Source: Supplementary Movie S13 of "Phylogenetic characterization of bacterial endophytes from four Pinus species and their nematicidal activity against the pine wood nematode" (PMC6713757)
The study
The authors isolated bacteria from needles, stems and roots of four Pinus species in Korea, made ethyl acetate extracts of them, and tested the extracts in vitro on eggs, L3/L4 juveniles and adults of the pine wood nematode Bursaphelenchus xylophilus.

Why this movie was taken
It is the positive control of the adult-stage test. Adults (grown about 9 days on the fungus Botrytis cinerea; average length given as 773 µm) were treated with abamectin, a commercial nematicide, at 1,000 ppm; the caption refers to 24 h of treatment. The companion adult movies show water, solvent (3% DMSO in methanol) and two bacterial extracts. Single panel, greyscale microscope view, with no fluorescent marker mentioned. 7 frames; the white clock at top right is partly hidden against the background but appears to run from 00:00 to 00:06 s, about 1 s per frame (separator hard to read). Scale bar 100 µm.

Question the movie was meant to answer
What are the posture and movement of adult nematodes after abamectin treatment, and do individual worms differ?

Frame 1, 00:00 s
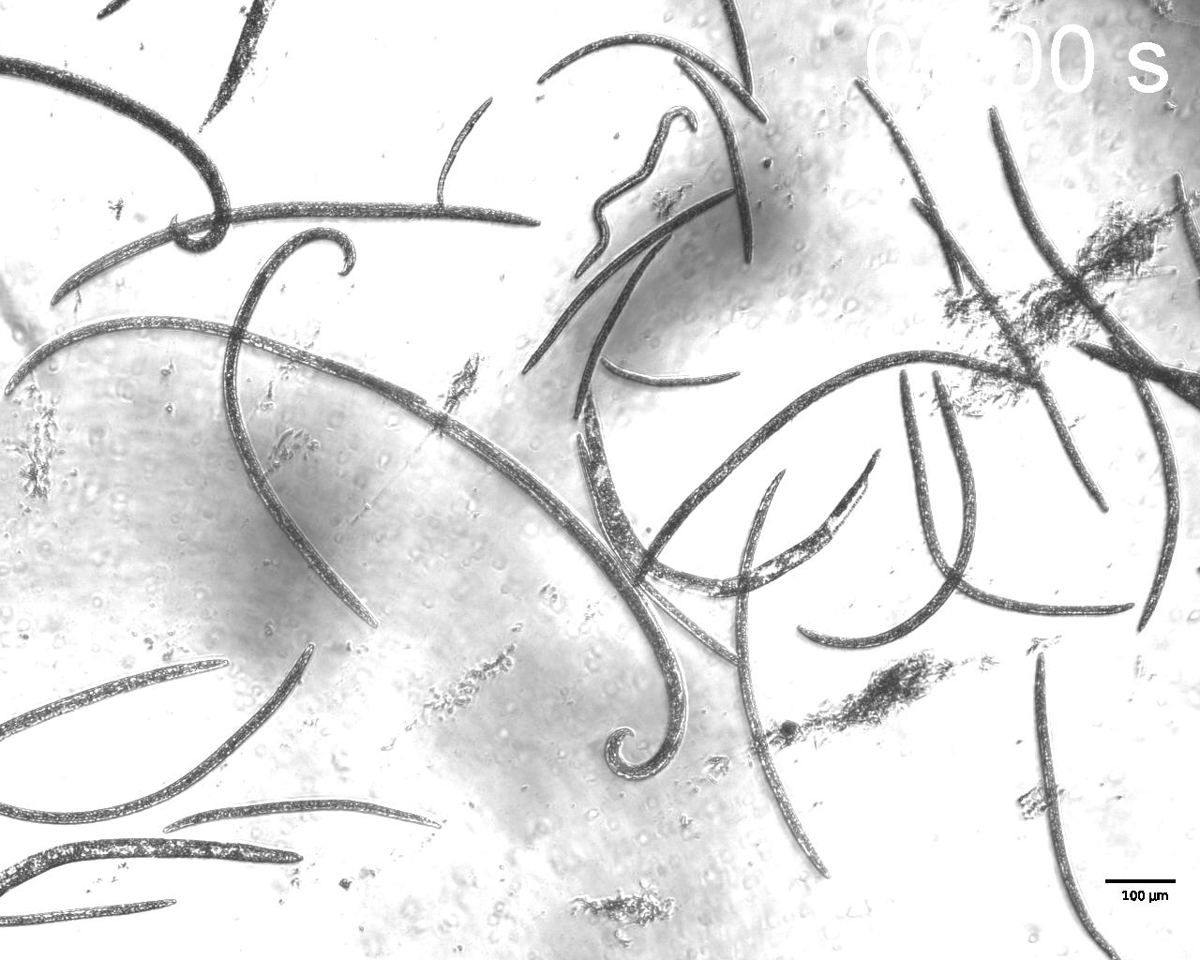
These are pine wood nematodes, whose body is a pressurised tube: an elastic cuticle surrounds fluid and organs, with longitudinal muscle in dorsal and ventral bands. In well-studied nematodes such as C. elegans, cholinergic motor neurons contract one side while GABA neurons relax the other, so bends travel along the body and drive swimming. Abamectin is known from other work to hold open glutamate-gated chloride channels, silencing neurons and some muscles, including the pharynx, and causing flaccid paralysis. The test here is whether any worm can still bend after exposure.

Most worms already have the posture expected when that alternating drive is lost: they lie straight or in one shallow arc, without the serial bends of a swimming wave. A few hook one end, which could be residual muscle tone or, in some, the naturally curved male tail. One small worm differs sharply, with several alternating bends along a body of only about 0.3 mm, so it is probably a juvenile and may retain neuromuscular activity. One large worm has patchy, cleared contents, possibly degenerating tissue, though gut or gonad could also look uneven. Posture alone cannot separate paralysis from rest or death; the following frames must show who moves.

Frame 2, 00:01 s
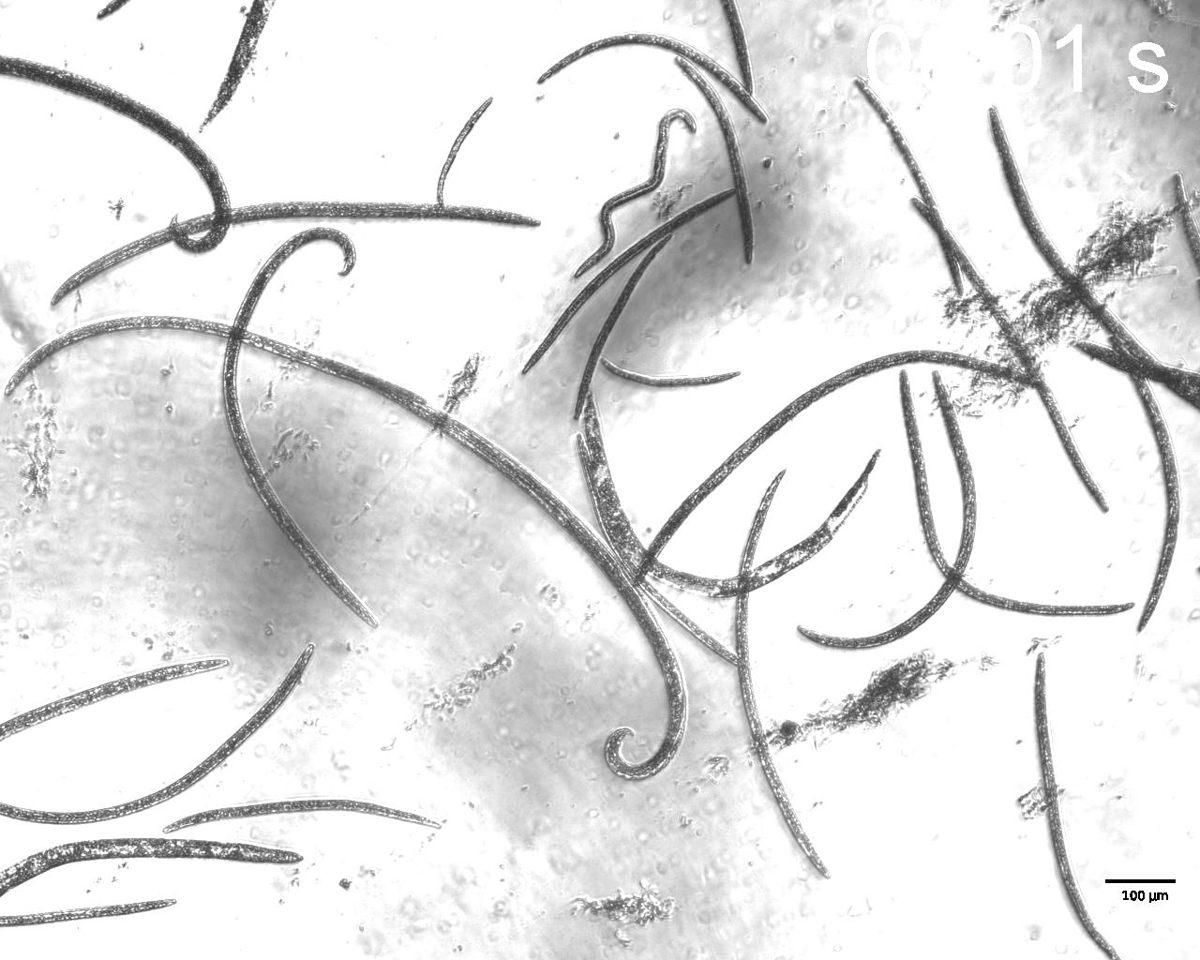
The small worm, probably a juvenile, is still bending under its own muscle power, so its motor circuit is not fully silenced. In one second its midbody shifts sideways by a little less than a body width, and the bend nearest the hooked end sharpens. Neighbouring worms and debris stay put, which argues against fluid flow or stage drift. Alternating bends need local muscle contraction on opposite sides, so some motor neurons and muscle must still be excitable. Yet both ends hardly move: the worm changes shape without gaining ground, and one step is too little to show whether the bends travel as a wave.

The other worms hold their arcs and hooks unchanged, as expected if abamectin has silenced their motor drive, though one second cannot rule out rest or death. Why this worm differs is a guess: lower uptake, stage-dependent sensitivity or slower onset of paralysis could each explain it.

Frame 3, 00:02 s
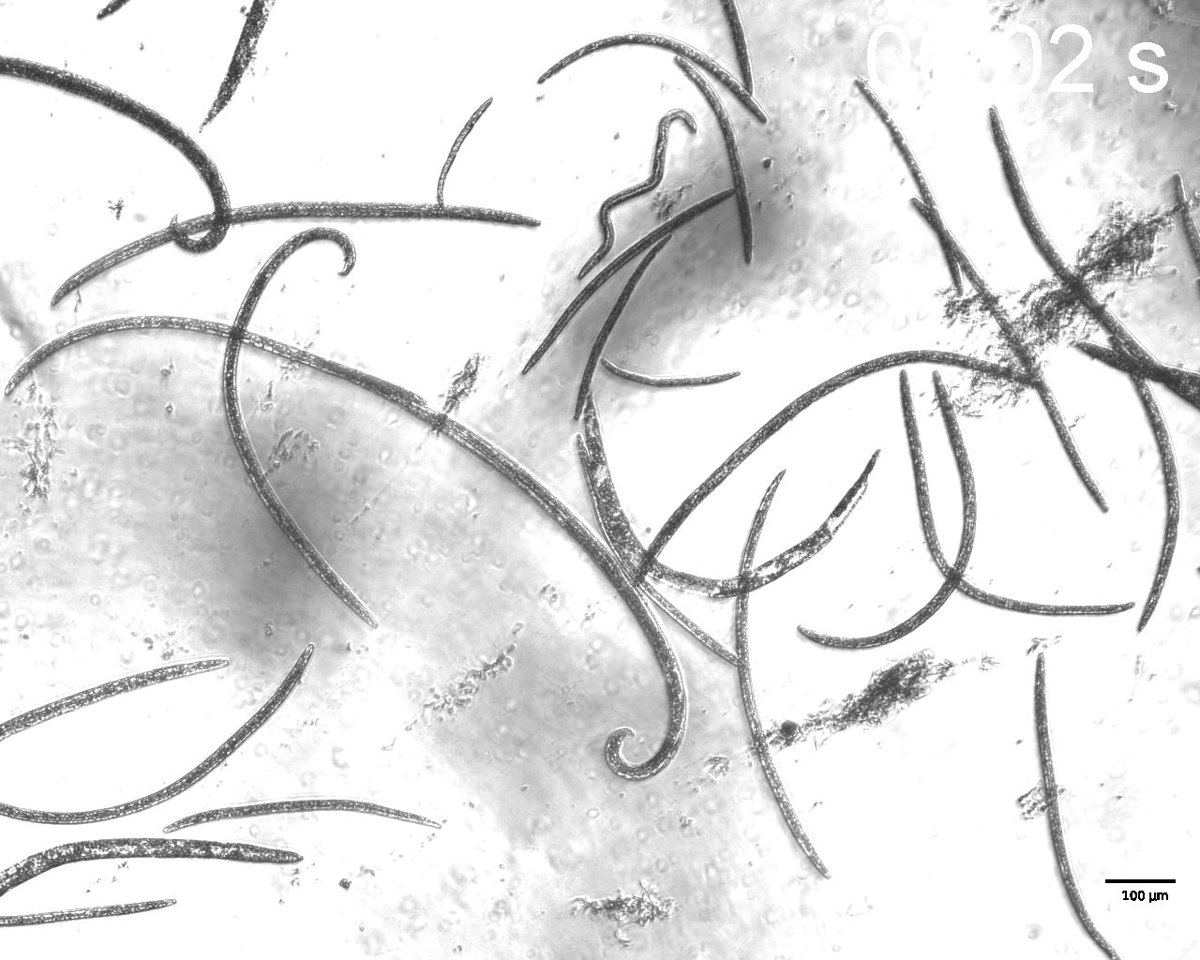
The small worm almost pauses, so its motor output is intermittent: after the 18 µm midbody shift of the first second, no part of it now moves more than about 4 µm. What remains is a slight swing of the pointed tip, roughly 3-4 µm toward the worm lying beside it, while the midbody eases back by 1-2 µm. Weak muscle activity could produce these opposed shifts, but so could elastic settling of the pressurised body after the earlier bend. All the bends keep their angles to within a few degrees and their places along the body, so the posture is held with no travelling wave and no progress. A pause this short could also occur in a healthy worm.

One adult-sized worm, about 1 mm long with a tightly hooked end, turns slightly: its straight end shifts sideways by about 2 µm, less than a tenth of its width, and its hooked end by under 1 µm the other way. The body pivots as a rigid rod without bending, and the worms touching it are carried along by about half a micrometre. That looks more like a passive slip or nudge than a muscle contraction, although a weak twitch cannot be excluded. No worm but the small one visibly bends.

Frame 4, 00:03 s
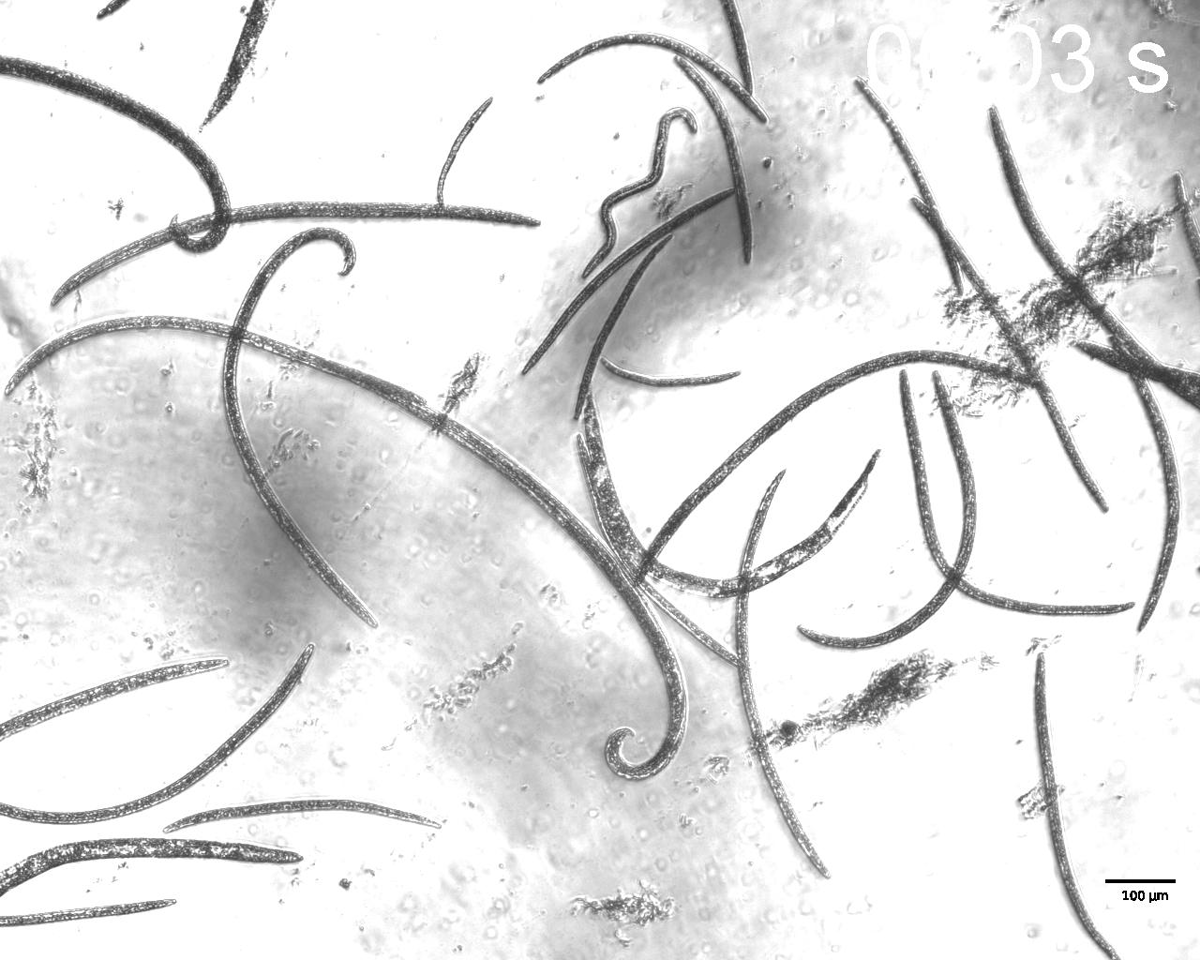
The small worm begins to move more again: its pointed tip swings about 10 µm toward the neighbouring worm, half a body width and nearly three times the last step. The midbody does the opposite, shifting some 4 µm away from that neighbour, which starts to take back the displacement of the first second. The midbody bend sharpens by only about 5°, and the next bend barely changes, so the pointed end mostly turns as a unit about the midbody. A modest one-sided contraction there, carried to the tip by the stiff body, would move the two regions in opposite directions in this way. The hooked tip stays in place and its arch shifts by only a few micrometres.

Pine wood nematodes in water make about 26 large head thrashes in 30 s (PMC9194688), so close to one per second. Here a reversal is only beginning after three seconds, which suggests slow, weakly alternating motor output and probably partial paralysis, although one-second sampling could miss faster movements. The bends keep their places and the worm makes no headway. The surrounding worms still do not bend.

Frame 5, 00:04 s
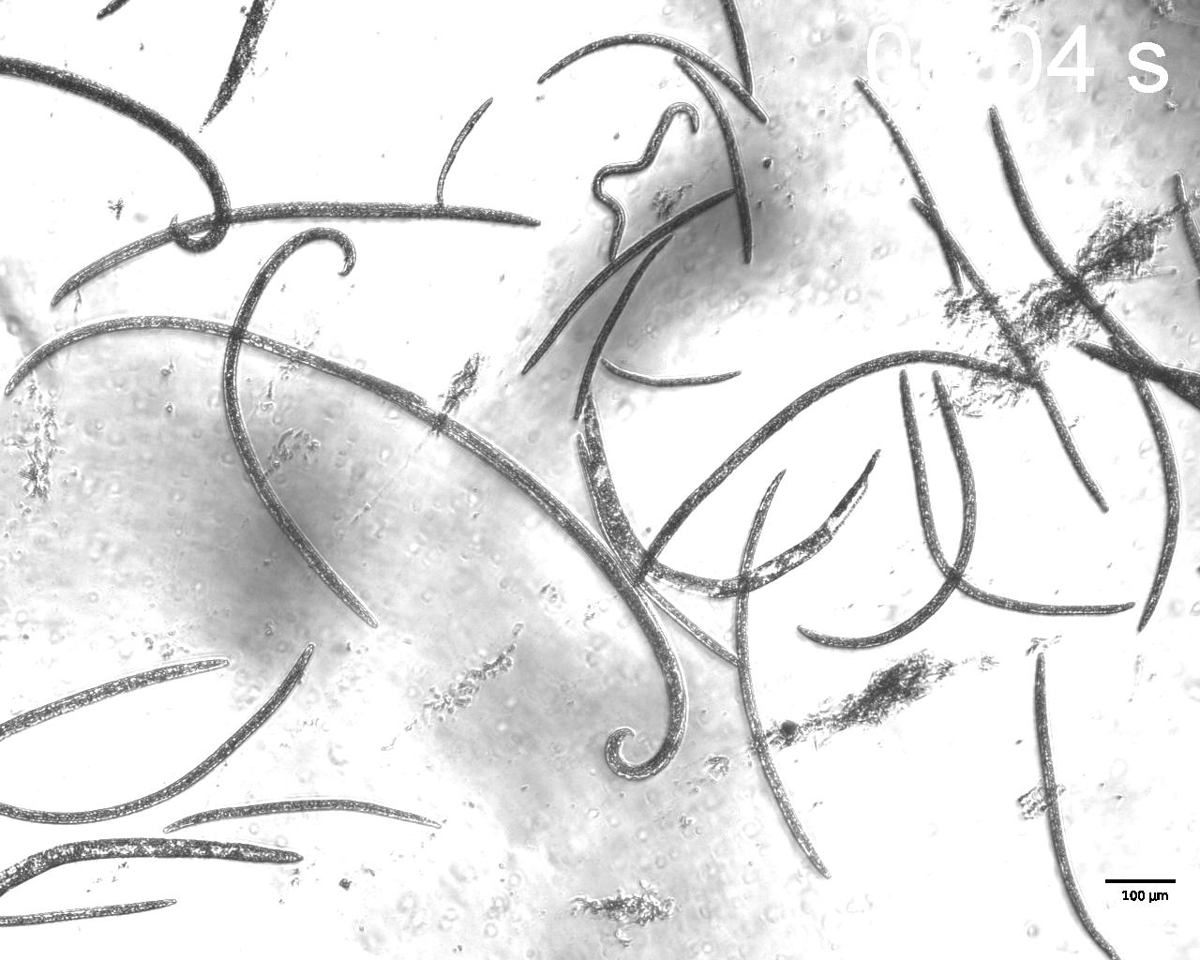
The small worm now makes a strong, fast contraction, so its motor drive is far from silenced. Its midbody leaps more than 30 µm away from the neighbouring worm, undoing and overshooting the shift of the first second, while its pointed tip swings about 45 µm the other way, more than two body widths and four to five times the last step, until it reaches that neighbour's edge. The midbody bend sharpens from slightly wider than a right angle to roughly 50°. The bends on either side keep about the same angle, though the one toward the pointed end now sits about 15 µm nearer the midbody. Body length is unchanged, while the ends come about 40 µm closer.

A strong one-sided contraction at the midbody explains this best: both halves fold about the tightened bend, with the hooked tip staying put, so the midbody is thrown one way and the free tip the other. The motor circuit can therefore displace the midbody first one way and then the other, but the reversal took seconds and left the bends in nearly the same order and places. Poor coordination remains likely, perhaps from partial paralysis. The neighbours do not bend and shift by no more than about 1 µm, so they show no response to this movement.

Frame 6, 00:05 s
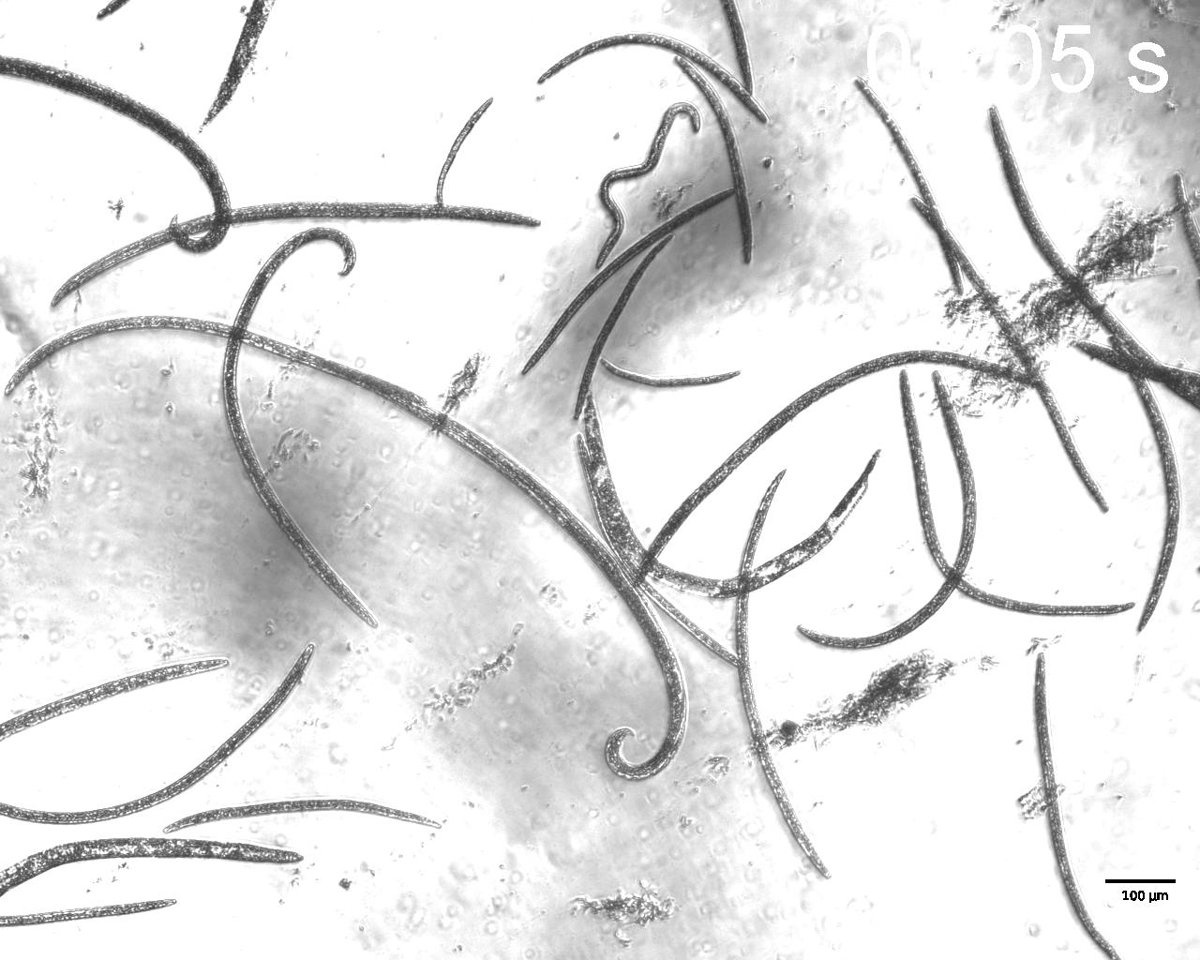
The small worm now partly releases its strong contraction, so it can relax a bend as well as make one. The tight midbody bend opens by roughly 25°, about half of what the contraction added. The midbody moves back by some 10 µm, the tip swings about 20 µm back along the edge of the neighbouring worm, and the ends move about 20 µm apart, again close to half of the last shortening.

The bends on either side do not sharpen as the midbody opens: the one toward the hooked end stays the same and the one toward the pointed end opens slightly. Muscle activity passing from one side of the body to the other is therefore not evident. Relaxation of the contracted muscle, with elastic recoil of the cuticle and pressurised fluid, is enough to explain the movement, and the neighbour may deflect the tip.

The hooked end barely moves and the bends keep their order and approximate places, so the contraction fades locally instead of travelling on as a swimming wave, probably a partial impairment. The other worms, including the one beside the tip, still do not bend.

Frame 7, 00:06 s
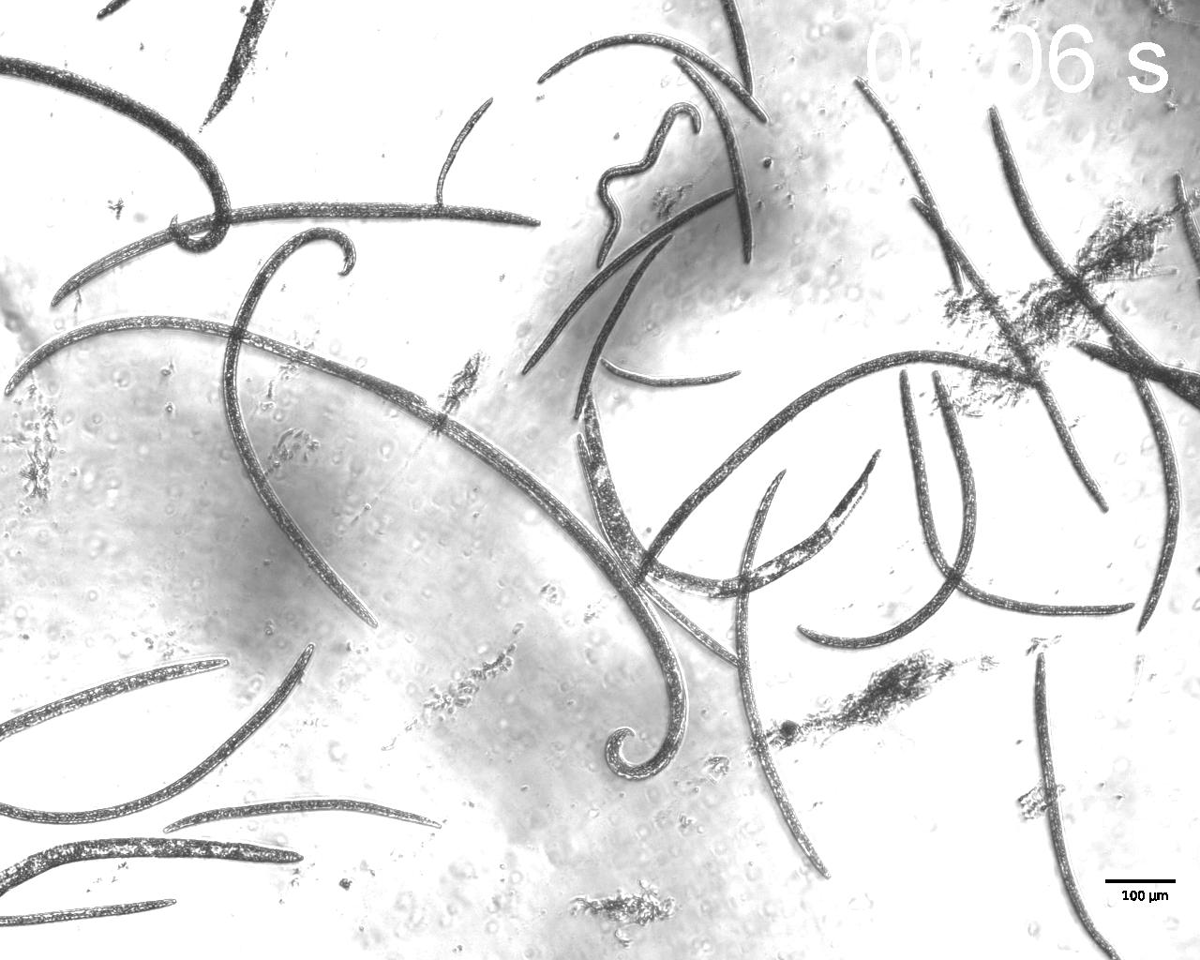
The small worm keeps relaxing, but much more slowly. All three bends along its body open further, each by roughly 5-12°, as its midbody shifts by at most about 6 µm; the pointed tip moves only about 2 µm beside the neighbouring worm and the hook stays in place. The midbody bend has now released about two thirds of what the strong contraction added. The rest is probably held by muscle tone, though contact with the neighbour or slow elastic recoil could also hold it.

Over six seconds this worm's midbody swung one way, nearly paused, was thrown back by one vigorous bend and then partly relaxed. The two bends toward the pointed end lie about 15-20 µm nearer the hooked end than before the contraction, at most a hint of very slow propagation, and the worm gains no ground. In the companion water and solvent movies most worms, including small ones, change their whole posture from each second to the next. Against that, this worm's motor output looks intermittent and poorly propagated, probably incomplete paralysis.

The other worms never visibly bend, as expected for abamectin paralysis, although without a touch or recovery test they could equally be dead. The one exception is probably a juvenile, so this does not show that adults differ in sensitivity.

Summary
Nematodes swim by contracting dorsal and ventral longitudinal muscle alternately around a pressurised body. From other work, abamectin holds glutamate-gated chloride channels open, silencing neurons and some muscle. From 00:00 to 00:06 s nearly all worms lie straight, arched or hooked at one end and never visibly bend, as expected without motor drive. One hooked adult pivots by about 2 µm at its straight end between 00:01 and 00:02, but as a rigid rod, probably passively.

One small worm, about 0.34 mm and probably a juvenile, still contracts. Its midbody shifts 18 µm by 00:01, it nearly pauses, and by 00:03 its pointed tip has moved 10 µm toward a neighbour. By 00:04 its midbody bends sharply, leaping more than 30 µm back while the tip swings about 45 µm. That bend opens by about 25° by 00:05 and 10° more by 00:06, with no matching sharpening of the next bend. The hooked tip stays put, no clear wave travels along the body, and the worm makes no headway. This fits intermittent, poorly propagated motor output, probably incomplete paralysis, though elastic recoil and contact with the neighbour could shape some of the movement.

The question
The movie answers this partly. Adult-sized worms lie straight, in shallow arcs or with one end hooked, and none visibly bends from 00:00 to 00:06. Individuals do differ: the small worm bends, most strongly between 00:03 and 00:05, while worms beside it stay still. It is far shorter than the stated adult average, so it does not show that adults vary in sensitivity. Adults differ visibly only in posture and internal contents. In the companion water and solvent movies most worms change their whole posture every second, so the general stillness here fits an abamectin effect; a few worms lie still even there, so no single motionless worm proves paralysis. The caption counts 86% as dead and paralysed, and six seconds without touch or washout cannot separate the two.

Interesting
1. Other short worms, roughly 0.2-0.4 mm in visible length, stay motionless, and the companion abamectin movie of juveniles shows none visibly bending, so small size alone does not explain the mover. Uptake, time of hatching or genotype might. I am fairly sure of the stillness, unsure of their stages. Staging worms individually, tracking them through a dose series and measuring drug uptake would test this.

2. The small worm's midbody and pointed half move while its hooked end hardly changes. Drug action may vary along the body, or that end may be stuck or resting. I am sure of the contrast, but not of the cause or which end is the head. Higher magnification, faster imaging and local touch would help.

3. At least one large motionless worm has patchy, cleared contents, unlike its more evenly granular neighbours. It may be degenerating, or have used up its lipid, or show normal gut or gonad. One study of this species saw vacuoles after an iodoindole but not after abamectin (PMC5533787), so the clearing need not be a drug effect. Confidence is low. Viability and lipid stains, with washout and untreated worms of the same age, would distinguish these.

